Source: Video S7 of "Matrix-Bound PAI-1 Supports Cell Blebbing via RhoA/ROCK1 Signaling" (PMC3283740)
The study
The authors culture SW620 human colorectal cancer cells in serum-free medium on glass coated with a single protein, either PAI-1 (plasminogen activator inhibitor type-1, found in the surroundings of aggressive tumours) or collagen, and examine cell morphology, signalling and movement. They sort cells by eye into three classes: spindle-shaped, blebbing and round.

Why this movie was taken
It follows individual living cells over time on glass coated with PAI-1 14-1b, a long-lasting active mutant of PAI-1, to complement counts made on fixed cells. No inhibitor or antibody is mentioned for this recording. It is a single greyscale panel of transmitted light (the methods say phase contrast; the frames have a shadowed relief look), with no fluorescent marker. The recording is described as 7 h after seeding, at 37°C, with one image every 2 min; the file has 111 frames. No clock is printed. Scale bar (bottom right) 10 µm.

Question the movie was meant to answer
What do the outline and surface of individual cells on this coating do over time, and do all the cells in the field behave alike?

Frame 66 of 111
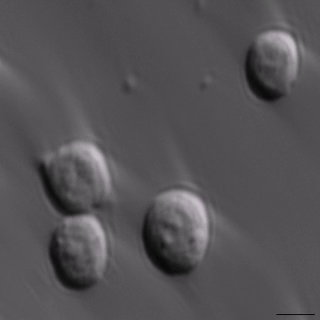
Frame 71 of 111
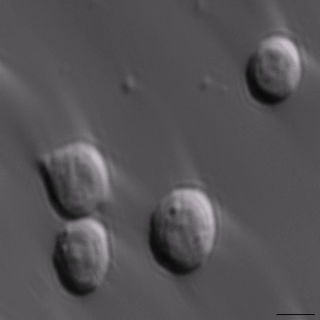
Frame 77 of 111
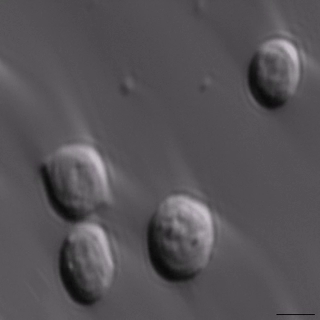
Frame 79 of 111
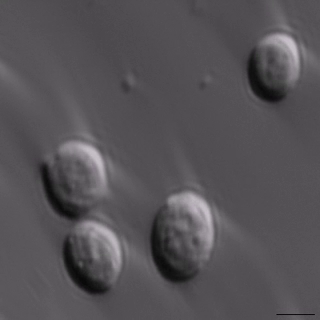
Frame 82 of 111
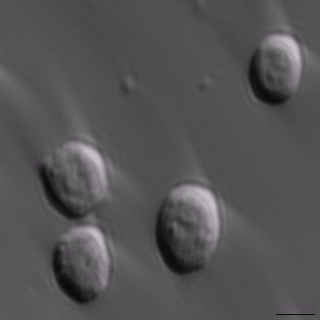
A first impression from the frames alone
A dark granule runs along the flank, reaches a shoulder as it indents, then retraces its path as the shoulder fills. Seen: a dark granule low on the pair-facing flank (frame 66) lies higher in frame 67 and beside the stepped shoulder in frames 70-71. It then returns partway down by frames 76-77, as the step fills in. A granule on the opposite flank moves little over the same period. Inference: a reversible cortical contraction or cytoplasmic flow may couple the organelle to the surface step. Simple flat rotation of a rigid body would move both granules. Identity between frames is assumed, and motion in depth is unresolved.

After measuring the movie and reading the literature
A cell granule shuttles; surface link unproven
In one round cancer cell, one dark speck travelled about 11 micrometres up one side and back in roughly 26 minutes while the nucleus and a second speck stayed put, and the small surface dent it passed also appeared six other times without it.

Limits first: this is one excursion by one granule in one cell, without markers, inhibitors or depth. Movement is measured; its cause is not.

The first reader saw a dark granule climb the pair-facing flank, reach a shoulder as it indents, and return as the shoulder fills. The excursion is real. Relative to a patch of nuclear texture the granule rises 11.6 µm between frames 66 and 73 and by frame 79 is 2.5 µm from its start, about 26 min in all. The return is more complete than reported and the top is later. Background marks are steady to half a pixel, the nuclear patch turns by no more than 10°, and the opposite granule stays within about 3 µm, so drift and whole-cell rotation do not explain it. Identity is assumed, most weakly at frames 66-67.

The step is less secure. It lies where relief shading turns from dark to bright, and three masks failed there. A traced outline shows a larger defect at frames 69-71. When I erased the granule from the images and traced again, the defect fell from 75 to 51 px at frame 69 and from 73 to 35 at frame 70, but stayed at 52 at frame 71. Part of the apparent step is therefore probably the granule touching the outline.

Does the pairing mean anything? For it: height and step match best at zero lag, first of 97 window offsets. After erasing the granule the match drops to 0.47 and fifth of 97, which is weaker but not absent. Against it: of seven step events in this cell, a granule sat at the shoulder in one; it was there for seven frames, and the step was large in two. It had climbed most of the way two frames before the step grew, and it stayed after the step had mostly gone. Outside the window there is no positive link. The deepest visible step, frame 94, has no granule there, though the outline missed that step.

The likeliest account is ordinary two-way organelle transport in peripheral cytoplasm, about 60%. Vesicles with opposing motors pause and reverse unaided, and lysosomes move both ways. Fig. 1E's peripheral tubulin in a fixed blebbing cell offers a plausible track, untested here. One-sided flow remains a fair rival at about 25%, since one tracer cannot rule it out.

In S8 one round cell contains a wandering granule by eye, but the pairing was not tested in any other movie. The paper uses this recording for the starred neighbour only (Fig. 5E); Figs 1-3, S1 and S3 show fixed or lysed cells. Labelled organelles and microtubules at one-second intervals, with nocodazole or blebbistatin, would decide.

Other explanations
1. Passive carriage by local cytoplasmic or cortical flow on that flank: about 25%. For: slow mean speed, cell changing shape. Against: nucleus and other granule do not follow; with one tracer, one-sided flow cannot be excluded.
2. Causal reversible coupling between step and granule: about 6%. For: zero-lag match, first of 97, still fifth of 97 after erasing the granule. Against: granule starts first and outstays the step; step without granule in 6 of 7 events.
3. Two different granules passing through focus: about 6%. For: jumps of 4.9 µm (f66-67) and 3.3 µm (f73-74). Against: same dark spot with bright neighbour in f68-71, no competing spot in most frames. Not testable without z-stacks.
4. Whole-body roll or flat rotation: under 3%; nuclear patch keeps pattern and place.
5. Stage drift: excluded.
For the step alone, granule contamination and the low-contrast line between dark and bright relief are serious rivals: the step at f70 falls to baseline when the granule is erased, and three masks failed there.

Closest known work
Nearest: PMC9452499 (opened), a comment on two-way lysosome transport by kinesin and dynein: same kind of to-and-fro movement; there the organelle is identified, here it is not, and no surface step is involved. PMC10662051 (passages opened): purified vesicles with opposing motors pause and reverse; in vitro. PMC7817837 (passages opened): particles in blebbing DLD1 cells are more mobile in expanding than retracting blebs; links mobility to surface phase, but within blebs and at 50 Hz. PMC3492328 (passages opened): DIC movies of blebbing SW620 cells; no granule tracking in the passages read. What is left as new is only one unlabelled example in an SW620 cell on PAI-1.

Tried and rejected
Threshold masks for the step leaked into the halo, kept only the bright cap or broke at the neutral shading line. The minimum-path outline was kept, though it bridges the obvious step at f94, so low values do not prove absence. The S8 scale-bar detection in a check picked up dark cell edges; no µm value is given for S8. Lag correlations are descriptive only: one selected window, autocorrelated curves. An earlier leg of the path (upper-right granule at f58-60 becoming the lower-left one at f62) was dropped: identity through f61-63 not secure. Erasing the granule may also remove true edge. Literature searches found no report of this coupling.

